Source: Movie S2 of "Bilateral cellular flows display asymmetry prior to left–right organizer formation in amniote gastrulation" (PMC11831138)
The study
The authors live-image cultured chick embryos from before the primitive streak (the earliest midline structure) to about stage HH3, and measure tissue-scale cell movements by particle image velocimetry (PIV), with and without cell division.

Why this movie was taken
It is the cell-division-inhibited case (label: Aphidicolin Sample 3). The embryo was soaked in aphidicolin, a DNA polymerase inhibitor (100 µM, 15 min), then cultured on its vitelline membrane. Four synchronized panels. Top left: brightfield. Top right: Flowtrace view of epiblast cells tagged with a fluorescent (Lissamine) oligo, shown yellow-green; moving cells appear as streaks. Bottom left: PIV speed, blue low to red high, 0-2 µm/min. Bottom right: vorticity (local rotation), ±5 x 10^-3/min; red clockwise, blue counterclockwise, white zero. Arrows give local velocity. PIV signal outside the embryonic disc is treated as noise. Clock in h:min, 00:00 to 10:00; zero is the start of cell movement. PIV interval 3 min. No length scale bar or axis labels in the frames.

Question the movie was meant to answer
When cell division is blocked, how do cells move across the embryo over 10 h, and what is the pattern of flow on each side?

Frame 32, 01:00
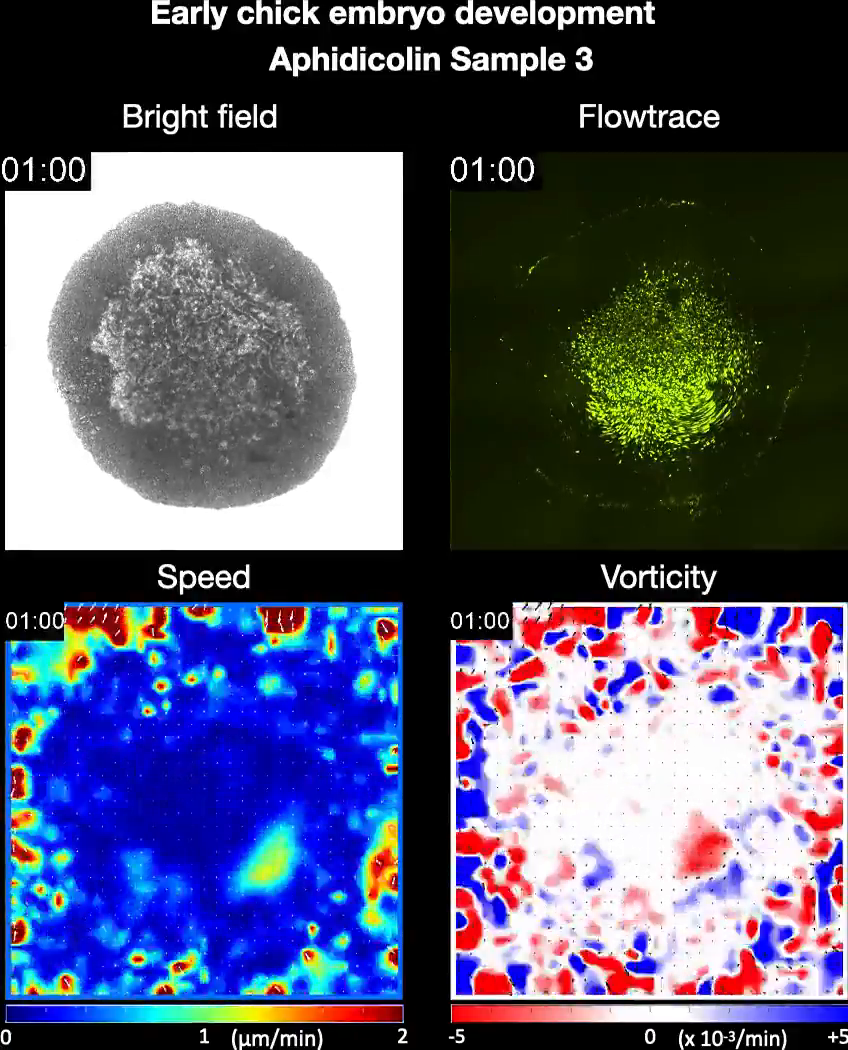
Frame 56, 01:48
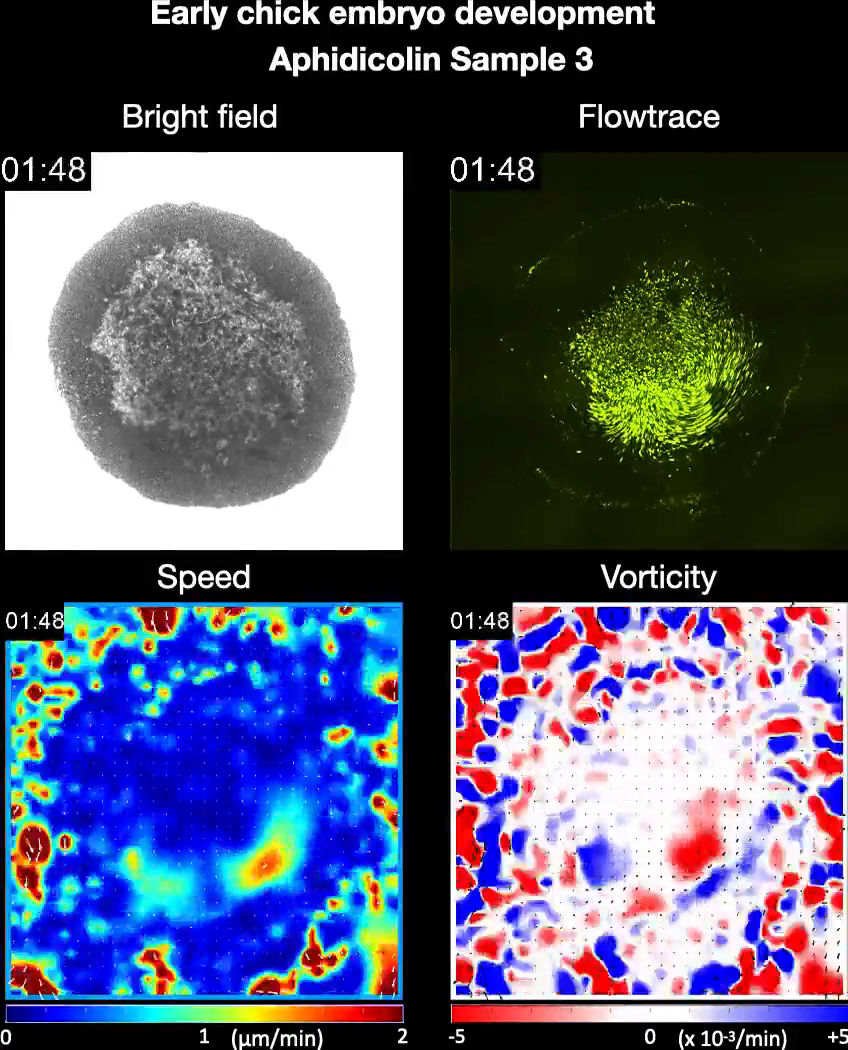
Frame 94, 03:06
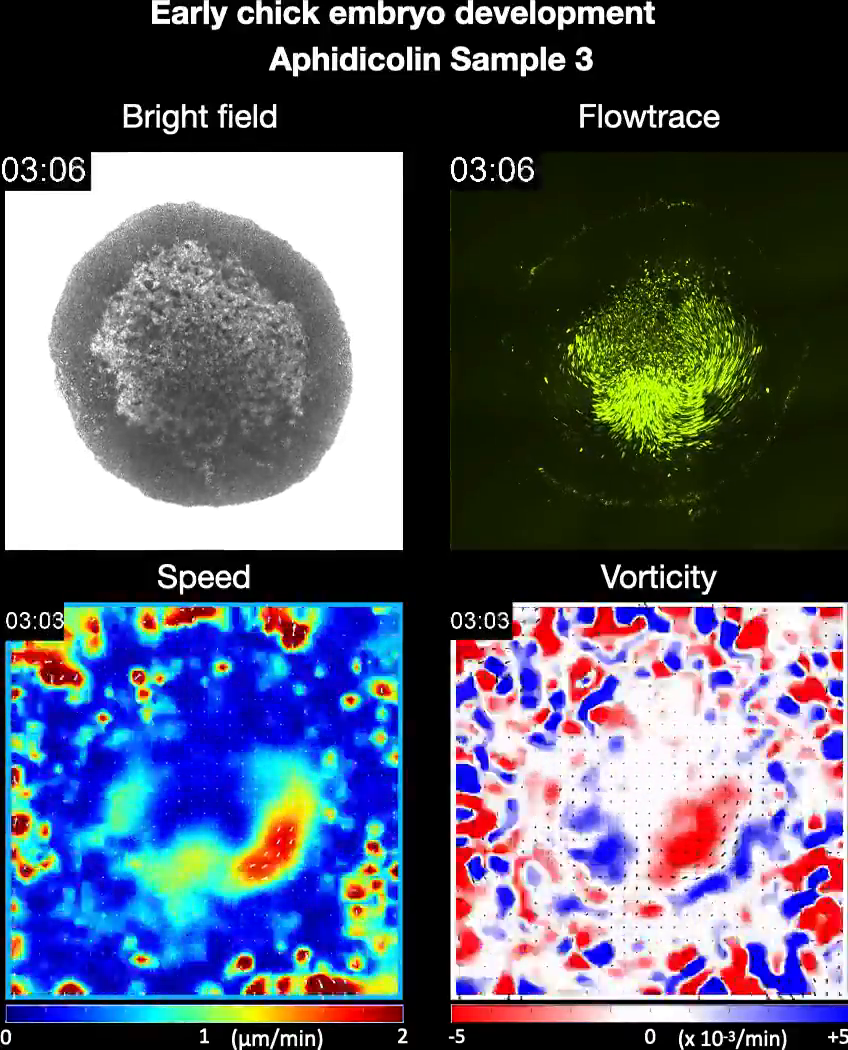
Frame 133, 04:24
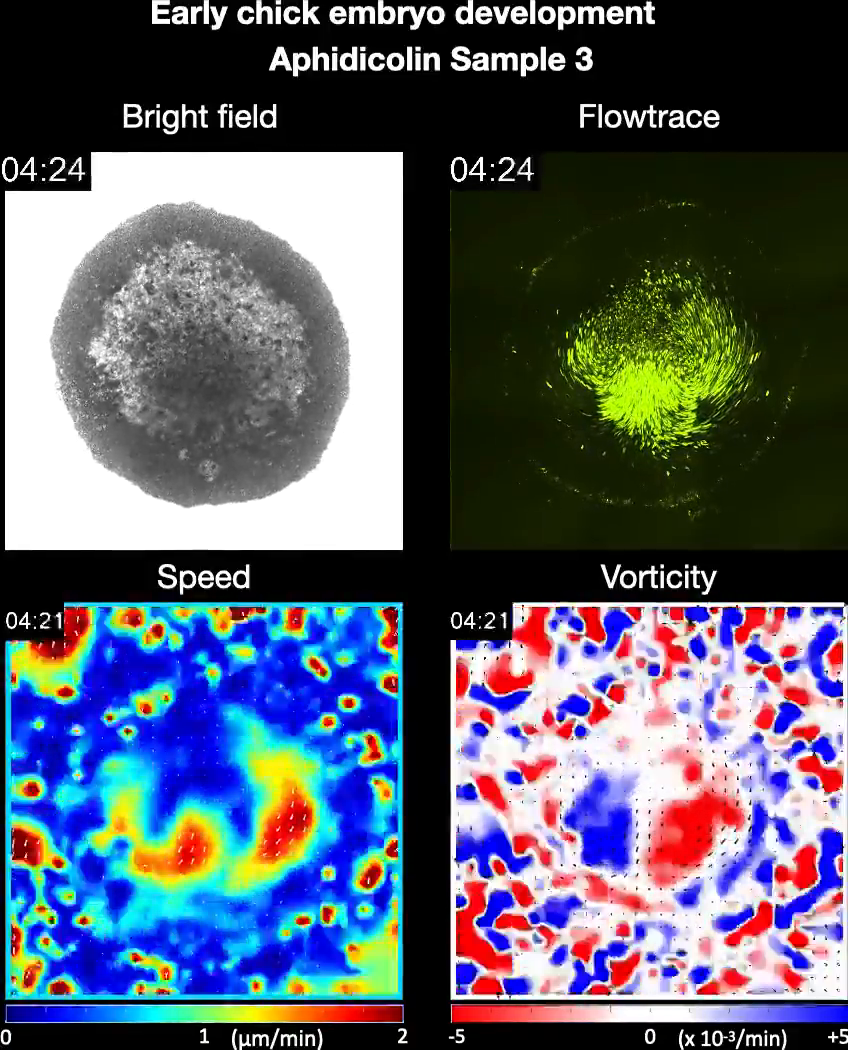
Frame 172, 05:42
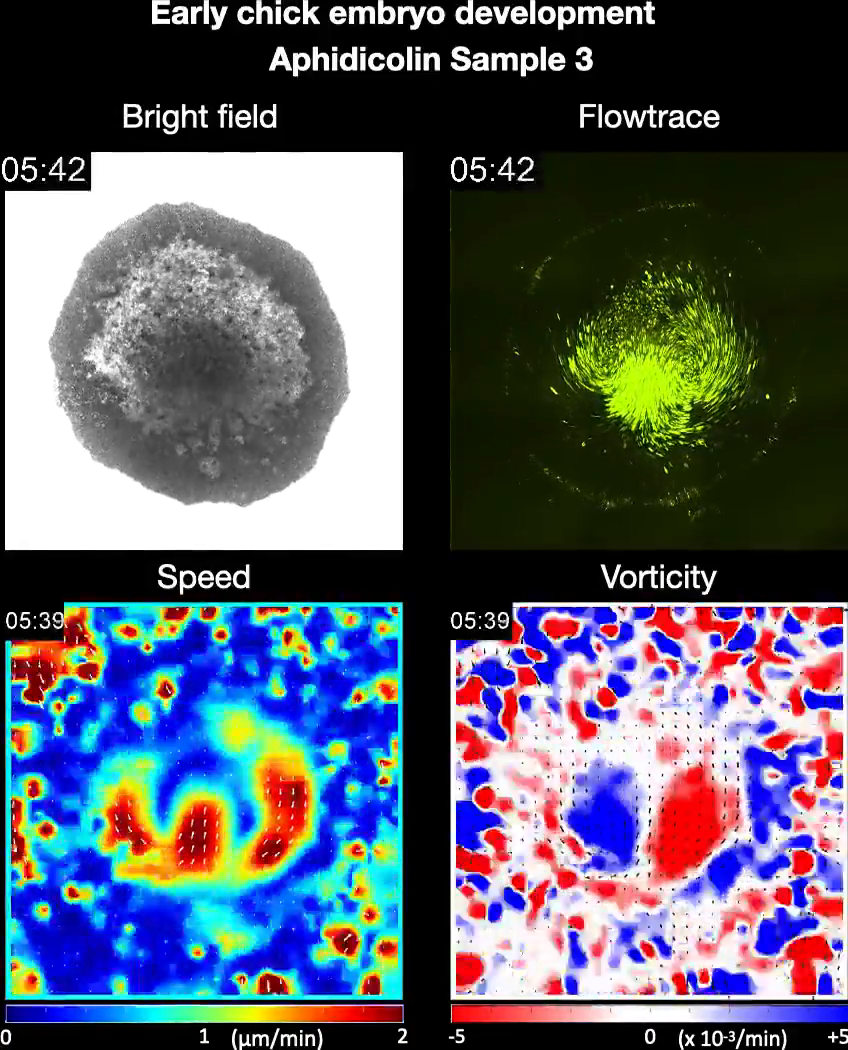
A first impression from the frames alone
The paired flow is lateralized from onset: the clockwise flank starts first and stays larger for ten hours despite the intended division block. Seen: by about 00:12-00:30 only the clockwise flank moves. The other flank becomes clear near 01:06-01:24 and stays slower until after 05:00. The clockwise region remains the larger one almost throughout, even after both margins reach the 2 µm/min ceiling. Established: lasting left-right differences in chick are usually placed later, around the node. Per the summary, a review reports right-sided dominance that can persist under mitotic arrest. Inference: the bias may lie in marginal contractility or adhesion, and would not require division if the block holds. The very early lead differs from the companion untreated embryo described in the summary, where dominance came late. It may therefore be two phenomena: an individual or drug-related onset delay, and a later systematic bias.

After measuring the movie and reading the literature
Right side starts first: already in the paper
In one chick embryo with cell division blocked, the labelled surface cells on the image's right side speed up roughly half an hour or more before those on the left and keep the larger whirl for ten hours, exactly as the source paper reports for this embryo.

The observation holds in this one embryo and is already printed in the paper. Epiblast cells sweep back along both margins, meet at the posterior and turn forward along the midline, making two opposed whirls. Here the labelled cells on the right, clockwise flank speed up first: right-flank speed passes 0.5 µm/min at 0.73 h and the left at 1.23 h, and the right is first at four of four thresholds. The clockwise rotation is larger in 294 of 302 frames, and its area is larger in ten of ten hours without drawing a midline. Late margin speeds are nearly tied and depend on the midline, so what lasts is rotation area rather than speed.

Several results count against a simple tissue-wide reading. Label covers about 2.3 times more of the right posterolateral flank. The early lead survives matching for label density, and at points trackable in both channels the labelled cells favour the right in nine of ten windows. Yet brightfield texture at those points favours the right in none of ten, the left in five, and is unresolved in five, including most of onset. Brightfield may show other layers, so this narrows the claim to labelled epiblast without overturning it. A label-poor notch sits where flow begins. My late streak tracking failed in the control, where it missed a known right dominance, and I have withdrawn it.

The reader's two-phenomena idea is plausible but not tested. Table 1 lists right onset in one of four controls and four of four treated embryos, and right dominance at the end in eight of eight. Two of two controls examined over time start left and end right. A drug effect on onset is not established (my Fisher estimate, P about 0.14). Marginal contractility or adhesion is untested: I found no side-resolved force or myosin data, and the group's earlier paper reports only that the phosphomyosin ring persists under aphidicolin. That the block held rests on sister embryos.

The Fig. 5 caption says of this embryo that flows first start on the right and stay right-dominant to the end; Fig. 6 repeats it, and the text concludes that the bias does not depend on cell division. Searches found no earlier report of this flow asymmetry, and a review credits this paper. Nothing in the observation is new. What remains is a caution: uneven label and disagreement with brightfield in one embryo.

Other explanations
(1) One bias from onset, amplified by arrest, the paper's view: about 25%. For: 4 of 4 treated start R. Against: 3 of 4 controls start L. (2) Local cause in this embryo, such as the label-poor notch or an electroporation injury where flow starts: about 15%. For: co-location. Against: no obvious hole in brightfield; Fig. S12 embryo also starts right. (3) PIV bias from uneven label: about 10% as sole cause. For: 2.3-fold more label posterolaterally on the right; brightfield shows no right lead in 10 of 10 windows. Against: lead survives label matching at frames 15, 30 and 45 and most co-located windows. Brightfield may image other layers, so it does not settle this. (4) Drift: unlikely at onset; anterior net motion is about 0.05 µm/min or less at frames 2-42 and blastoderm edges move up to about 0.16 µm/min through frame 52. (5) Mirrored image: labels fit a dorsal view, but orientation is not stated in the passages I read.

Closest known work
PMC11831138 (opened): same embryo and same result. Nearest other paper: PMC11087055 (opened in part), same group, eLife 2024: 4 aphidicolin embryos start polonaise movements lasting 2.2 h vs 6.5 h in controls, with the pMyosin ring retained; the passages read report no side bias. PMC12504268 (opened in part): 2025 review citing Asai et al. for left-right asymmetric movements. PMC12137940, PMC10699781, PMC7033729: abstracts only. Left as new: nothing in the observation itself; only the label-coverage imbalance and the brightfield mismatch in this one embryo.

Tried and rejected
Late speed dominance as robust: rejected. Late left-over-right tracking from Flowtrace: withdrawn, because the same method misses the control's known late right dominance (a check against). A left lead in brightfield at onset inside the labelled area: not supported, intervals include zero at frames 12-42. The left-over-right brightfield interval at frame 2 is at the noise level. Uneven label as the whole explanation: not favoured after label matching but not closed. Drift at onset: unlikely. Dense optical flow underestimates speed and mixes layers. The signed shares in a check were mostly NaN; only areas are used. Onset thresholds cannot be used in the control, already moving at time zero.

